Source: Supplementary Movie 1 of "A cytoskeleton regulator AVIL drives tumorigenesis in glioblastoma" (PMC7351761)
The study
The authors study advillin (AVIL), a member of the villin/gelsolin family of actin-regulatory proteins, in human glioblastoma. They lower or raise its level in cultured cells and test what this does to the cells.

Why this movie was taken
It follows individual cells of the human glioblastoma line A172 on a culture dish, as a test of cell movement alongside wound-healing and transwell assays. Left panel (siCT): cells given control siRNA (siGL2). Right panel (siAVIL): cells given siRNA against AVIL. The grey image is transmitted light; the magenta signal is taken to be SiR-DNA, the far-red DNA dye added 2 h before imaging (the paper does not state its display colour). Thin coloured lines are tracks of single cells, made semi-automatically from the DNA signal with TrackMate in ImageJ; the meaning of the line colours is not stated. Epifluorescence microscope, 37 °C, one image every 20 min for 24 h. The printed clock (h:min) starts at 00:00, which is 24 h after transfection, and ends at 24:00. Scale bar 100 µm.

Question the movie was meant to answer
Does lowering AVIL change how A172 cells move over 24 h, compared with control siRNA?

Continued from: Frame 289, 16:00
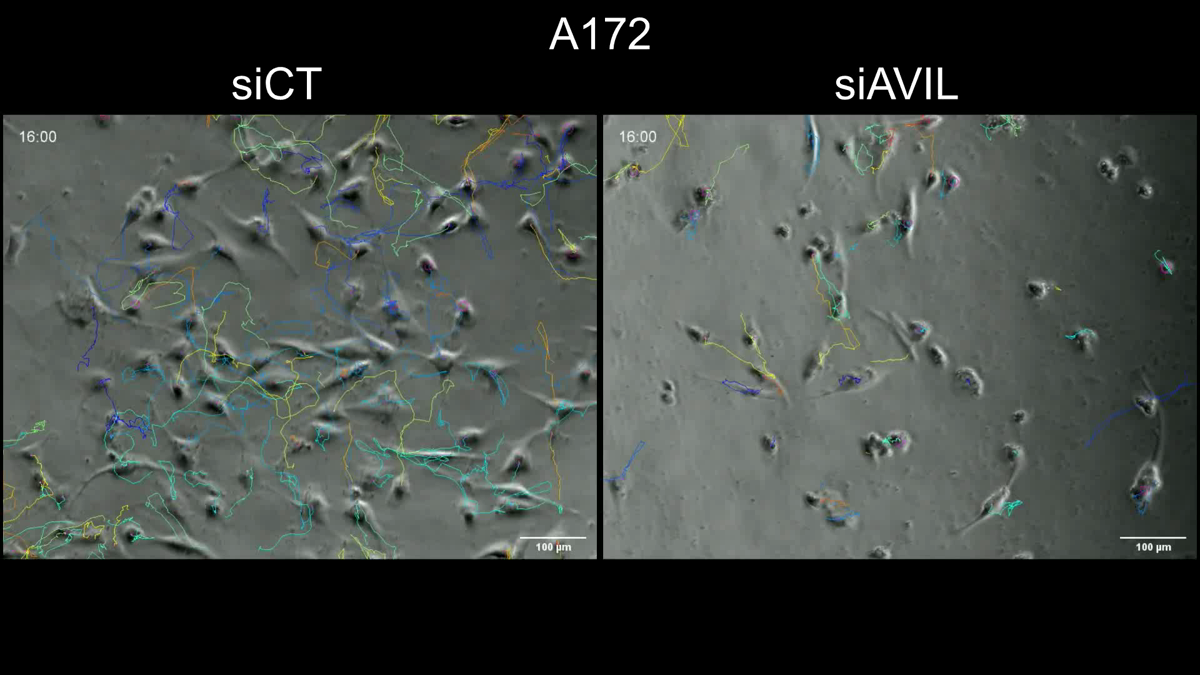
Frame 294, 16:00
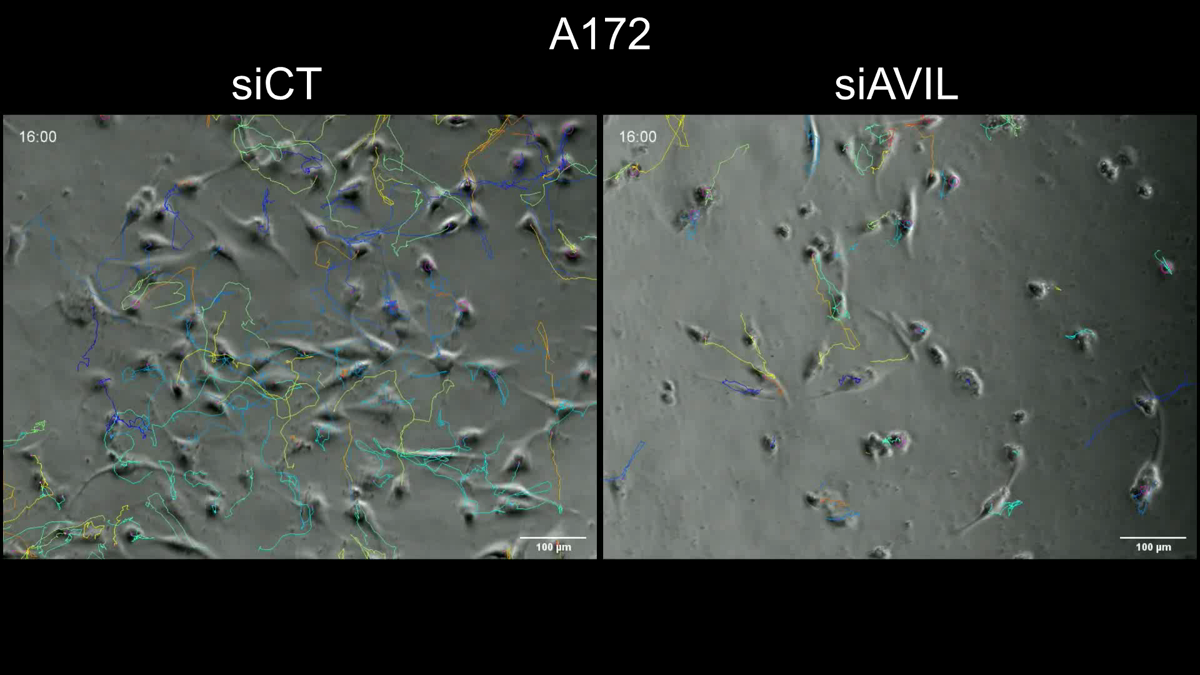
Neither population has advanced, because the clock still reads 16:00 and this is the same 20-min time point shown again; every control and siAVIL cell keeps its outline, nuclear position and track. The stillness is therefore no evidence of paused crawling, arrested mitosis or firmer adhesion in either condition.

The open questions carry over unchanged. Among control cells, the compact upper daughter of the central pair has yet to show whether it will re-spread like its sister. Among siAVIL cells, the long-tailed lower-right cell still has its tail, and only later time points can show whether its rear releases and the body follows, which would weaken the idea that failed rear release limits travel. The small unspread bodies likewise need more time before death can be separated from long-lasting rounding.

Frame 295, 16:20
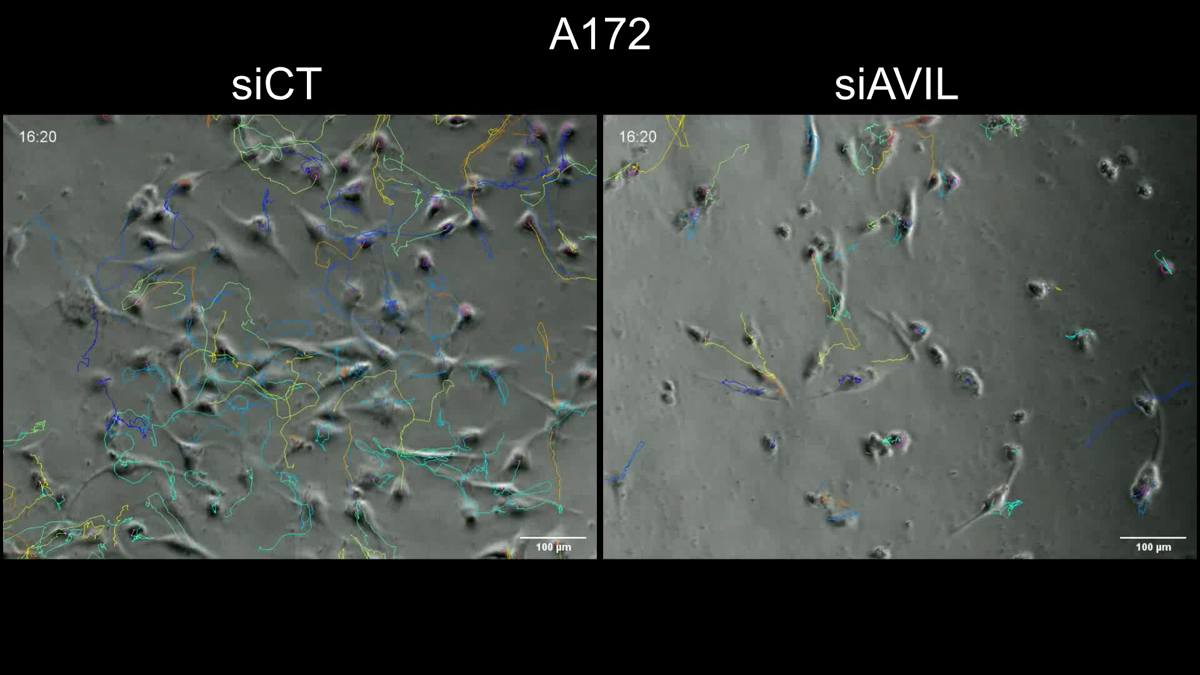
Control cells are still taking small steps and adjusting their adhesion, with no clear new division. The sister cells in the central pair drift a few micrometres further apart. The upper one is still compact. The lower one moves roughly 10 µm toward the triangular cell below and seems to extend a thin process that way, probably a new front. That triangular cell shifts slightly downward and loses rim brightness, consistent with flattening. Near the upper right, one control cell changes from a compact, bright-rimmed body to a paler, flatter one as it shifts, probably by spreading, while another moves upward by about 10 µm. Such small, differently aimed steps, each probably combining protrusion with rear retraction, build the bent control tracks.

The siAVIL cells hardly change: the long-tailed cell keeps its tail, and the small unspread bodies stay put. They therefore add nothing to the rear-release or cell-death readings, and 20 min of stillness is weak evidence by itself.

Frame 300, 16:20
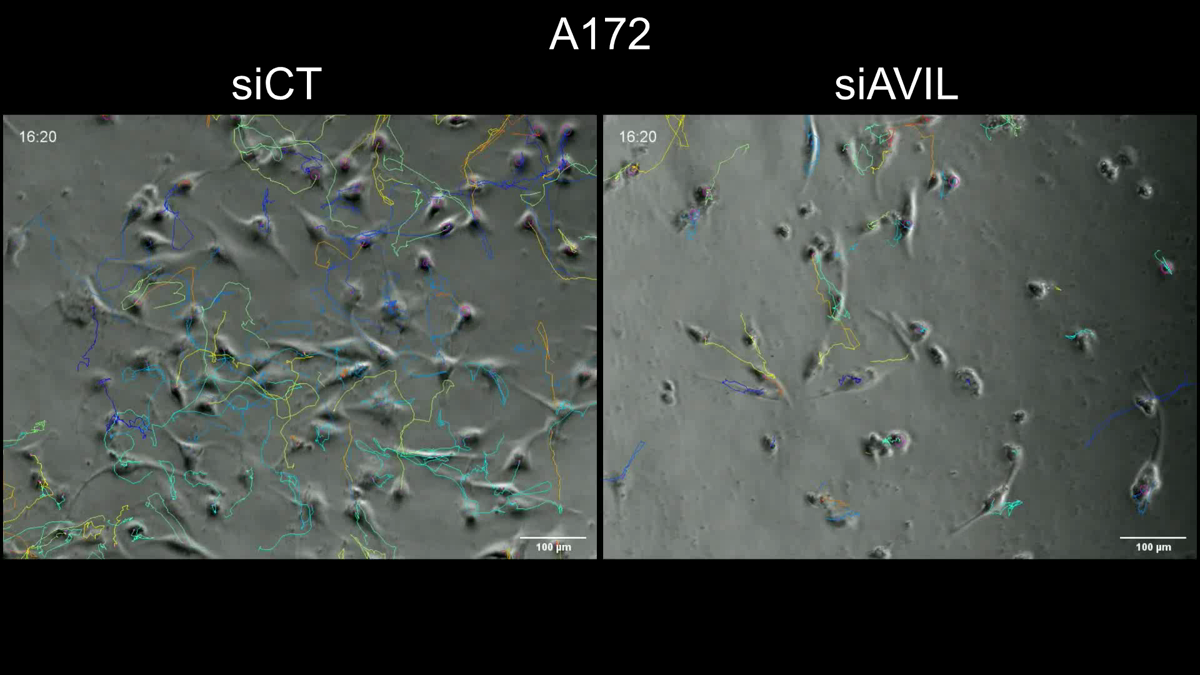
Neither population has moved on, because the clock still reads 16:20 and this is the same 20-min time point held on screen; every control and siAVIL cell keeps its outline, nuclear position and track. The stillness is no evidence of paused crawling, arrested mitosis or failed rear release in either condition.

The open questions therefore stand. Among control cells, the compact upper sister of the central pair has not yet shown whether it will flatten, and the lower sister's thin process has not yet shown whether it is a true new front that the nucleus will follow. Among siAVIL cells, the long-tailed cell is still anchored by its tail, and the small unspread bodies could still be dead or only rounded for a long time.

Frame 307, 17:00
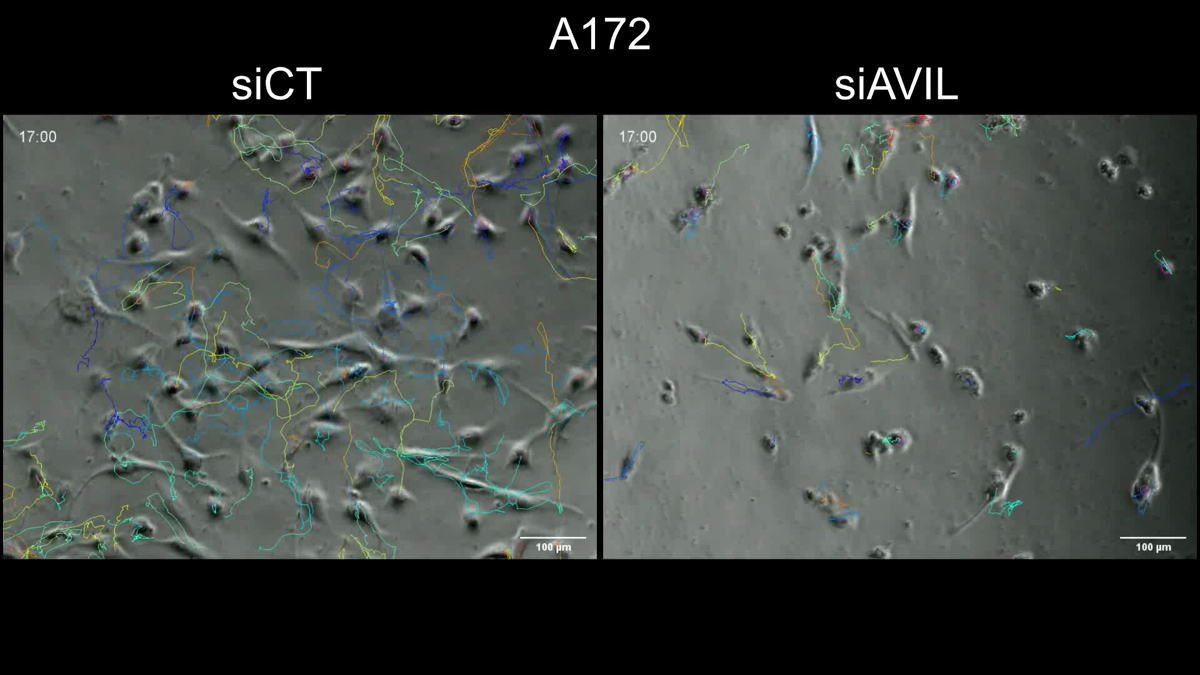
Control cells are rebuilding front-rear polarity after division. The compact upper sister of the central pair becomes a pointed, triangular cell by 16:40, then a curved body that has moved nearly 20 µm away from its sister by 17:00, so its compactness was not lasting arrest. The lower sister's process lengthens and thickens, but its cell body shifts slightly away from it. I called that process a probable new front; it now looks more like a trailing process, or a side protrusion without enough grip to pull the nucleus. The triangular cell below narrows and moves downward, fitting contraction coupled to rear release. Beside the flat central cell, a broad, faint edge sharpens into a compact shape, either a retracting protrusion or an overlapping neighbour.

Among siAVIL cells, a spindle cell advances inward at the lower left edge, and a lower-right cell stretched between two processes moves its body about 15 µm along the upper one, so some traction persists. Its opposite tail stays fixed and lengthens, so the body moves without rear release. The long-tailed right-edge cell remains anchored, and the small unspread bodies stay put, leaving their viability unresolved.

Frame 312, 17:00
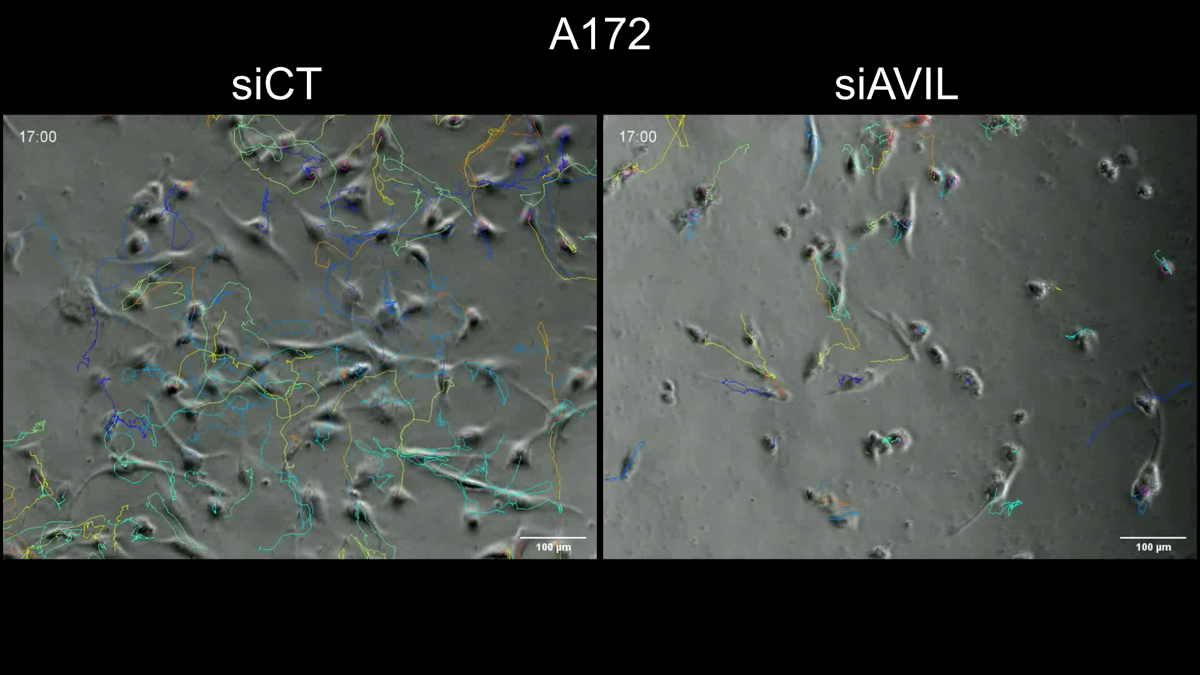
Neither population has moved on, because the clock still reads 17:00 and this is the same 20-min time point held on screen; every control and siAVIL cell keeps its outline, nuclear position and track. The stillness therefore says nothing about paused crawling, stalled division or adhesion strength in either condition.

The open readings stand. Among control cells, the next time points should show whether the lower sister of the central pair pulls in its thickened process, as a trailing tail would, or follows it with its nucleus, which would restore my first reading of a new front. The upper sister has yet to show whether its move away becomes sustained crawling. Among siAVIL cells, the long-tailed cell has had no further chance to release its rear, and the small unspread bodies could still be dead or only rounded for a long time.

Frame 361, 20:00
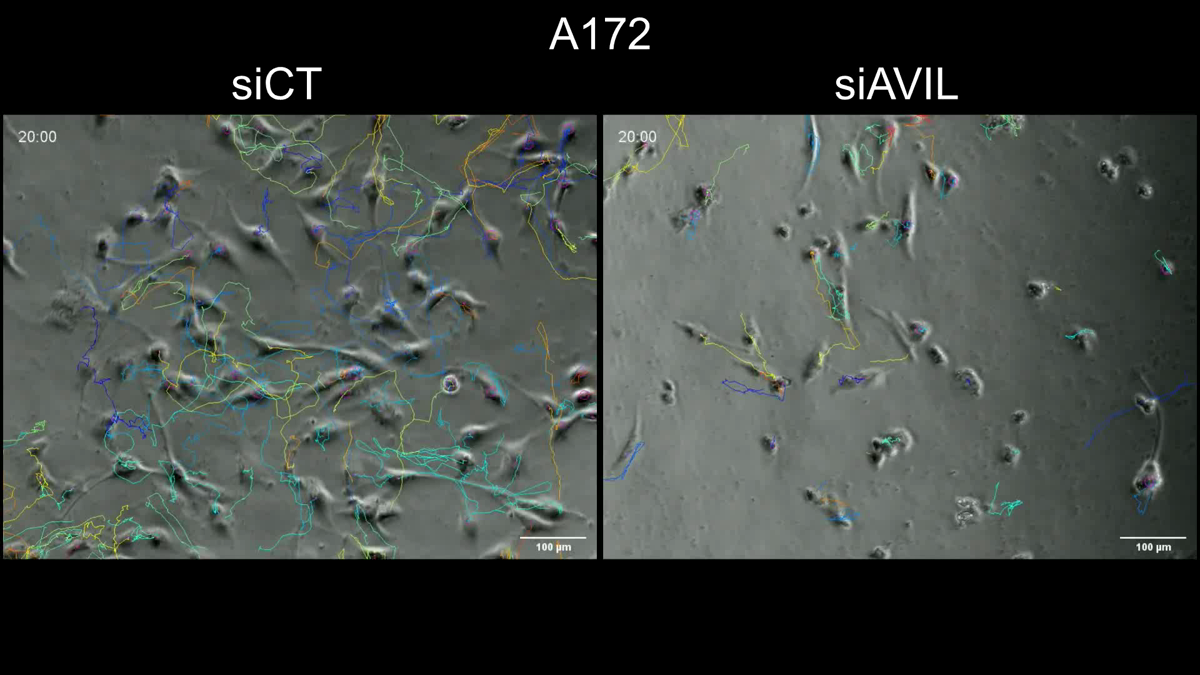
Control cells keep crawling and regrouping, and one enters mitosis. The compact upper sister of the central pair stays rounded, while the cell that sharpened beside the flat central cell lengthens and crawls up to it by 18:40; these are two cells meeting, not a division, and with cells arriving from above they form a loose chain by 20:00. The lower sister leaves its long process behind as a separate remnant by about 19:20, as a trailing tail would. A spindle cell further down shortens by 19:00 and is a smooth, bright-rimmed sphere from 19:20 to 20:00, probably in mitosis.

Among siAVIL cells, the lower-right cell with a fixed tail creeps about 10 µm further along its other process and stays elongated to 18:40, but by 19:00 its tail is gone and a bubbly body lies near the tail's former anchorage. It has not re-spread by 20:00. Probably the body lost its grip and contraction pulled it toward the tail; a drifting dead cell is less likely. Blebbing suggests apoptosis, although an upper cell that blebbed around 09:00 recovered. The tail therefore disappeared in a collapse, not in rear release during crawling. The right-hand cell keeps its long process. One upper-left cell appears to crawl toward the upper edge, while most others barely travel.

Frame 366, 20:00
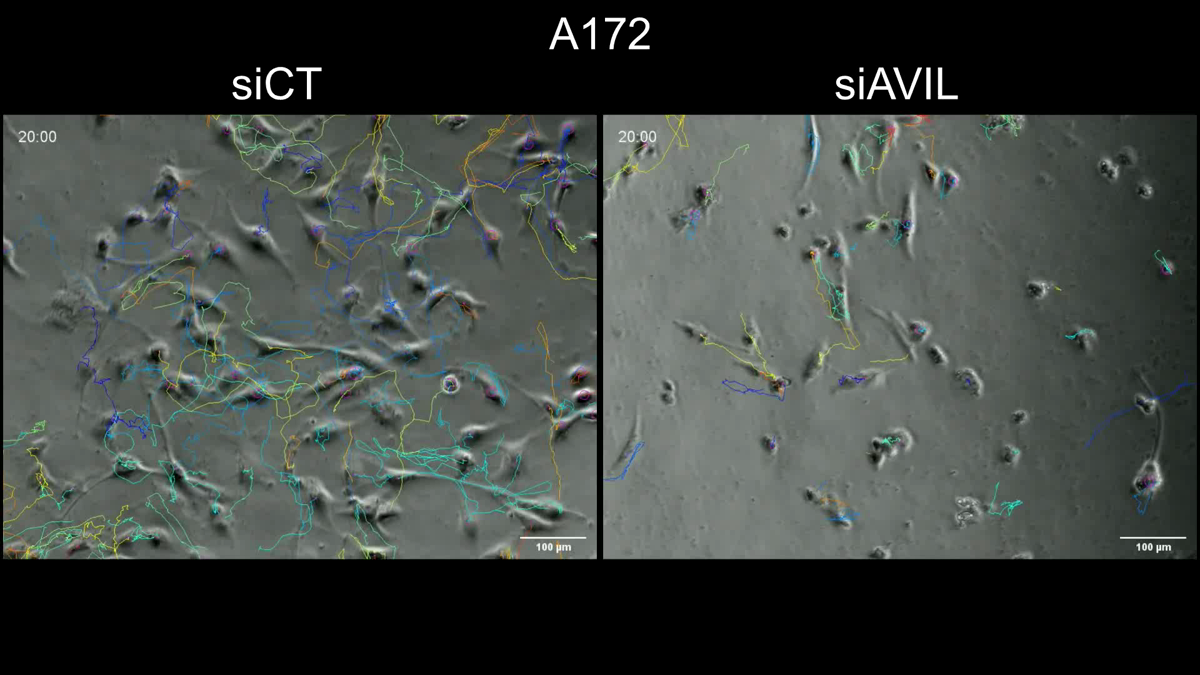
Neither population has advanced, because the clock still reads 20:00 and this is the same 20-min time point held on screen; every control and siAVIL cell keeps its outline, nuclear position and track. The stillness is therefore no evidence of paused crawling, mitotic delay or arrested blebbing in either condition.

The open readings stand. The smooth control sphere still has its bright rim and SiR-DNA signal and, at this time point, is a single body; splitting into two would confirm mitosis, while prolonged rounding would weaken that reading. Among siAVIL cells, the bubbly body left by the tailed cell's collapse could still re-spread, as one earlier rough cell did, or stay unspread, which would favour death. The right-hand siAVIL cell remains joined to its neighbour by its long process, so it has not yet shown whether that link can be released or can pull the cell body along.

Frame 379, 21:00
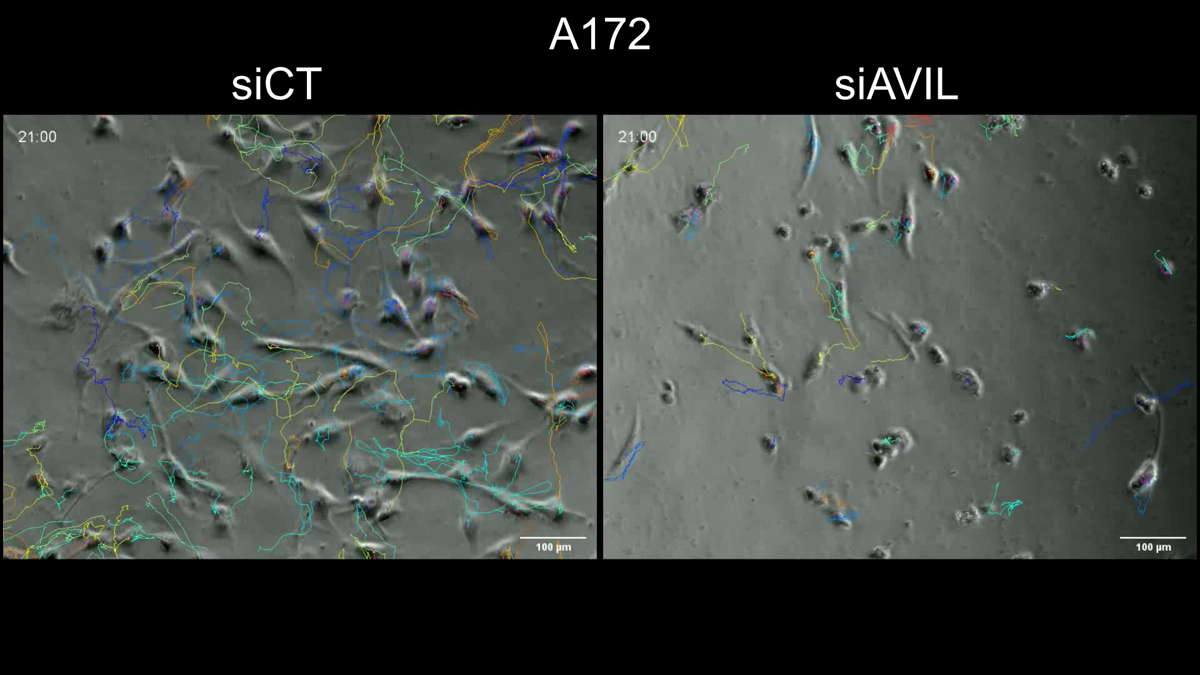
The control cells complete another division quickly. The smooth sphere has split into two irregular, bright-rimmed bodies by 20:20, confirming that it was in mitosis. The pair draws together by 20:40, then loses much of its rim contrast by 21:00, consistent with the daughters flattening as they rebuild adhesions after cytokinesis. Just above, several compact cells shift apart into a loose row of SiR-DNA-marked nuclei, so crawling continues around them.

Among siAVIL cells, one spread, lower-central cell contracts between 20:00 and 20:20 into a bright, bubbly body and by 21:00 is a compact, lobed cluster. Mitosis could produce two lobes, but a spread cell turning lumpy within 20 min fits strong myosin contraction and blebbing at least as well. The body left by the tailed cell's collapse looks less bubbly by 21:00 but remains small, so it may be re-attaching or deflating after death. The right-hand cell narrows without releasing its long process, and most others barely shift.

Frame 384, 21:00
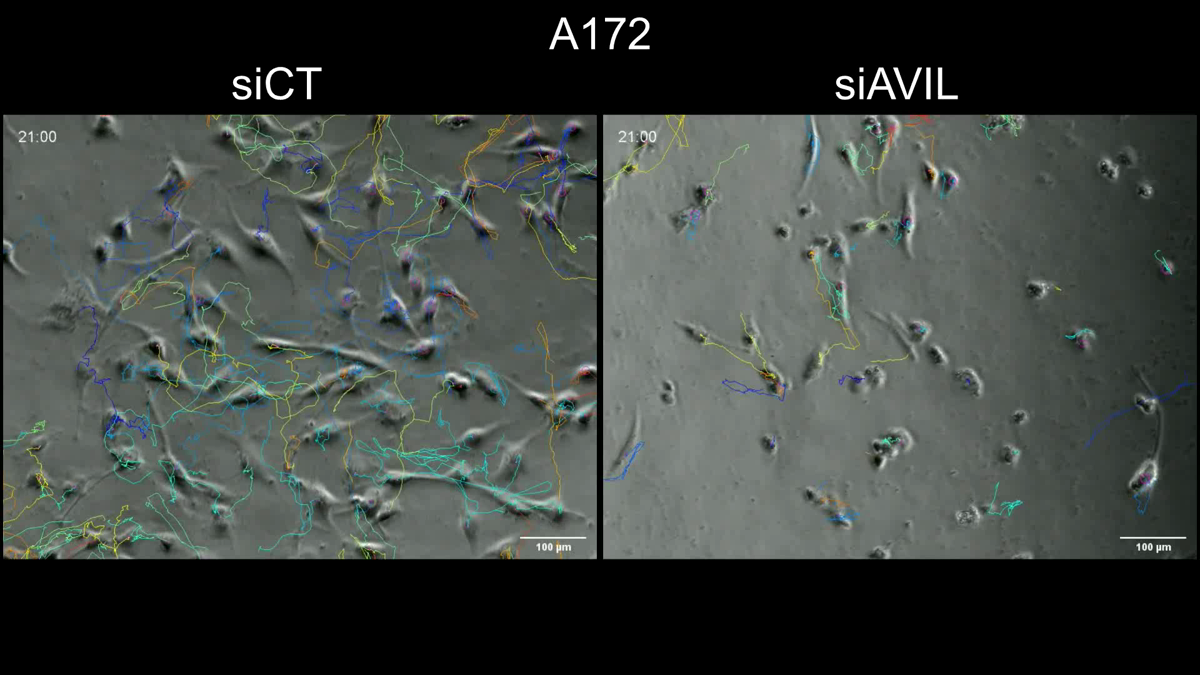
Neither population has advanced, because the clock still reads 21:00 and this is the same 20-min time point held on screen; every control and siAVIL cell keeps its outline, nuclear position and track. The stillness is therefore no evidence of paused crawling, slow re-spreading or arrested blebbing in either condition.

The open readings stand. Among control cells, the newly divided pair has lost much of its rim contrast but has not yet shown whether the daughters will separate and polarise, as earlier sisters did. Among siAVIL cells, the lower-central lobed cluster could still resolve into two spreading daughters, which would favour mitosis, or stay lumpy and unspread, which would favour blebbing and death. The small body left by the tailed cell's collapse could likewise re-attach or stay deflated, and the right-hand cell has still not released its long process.

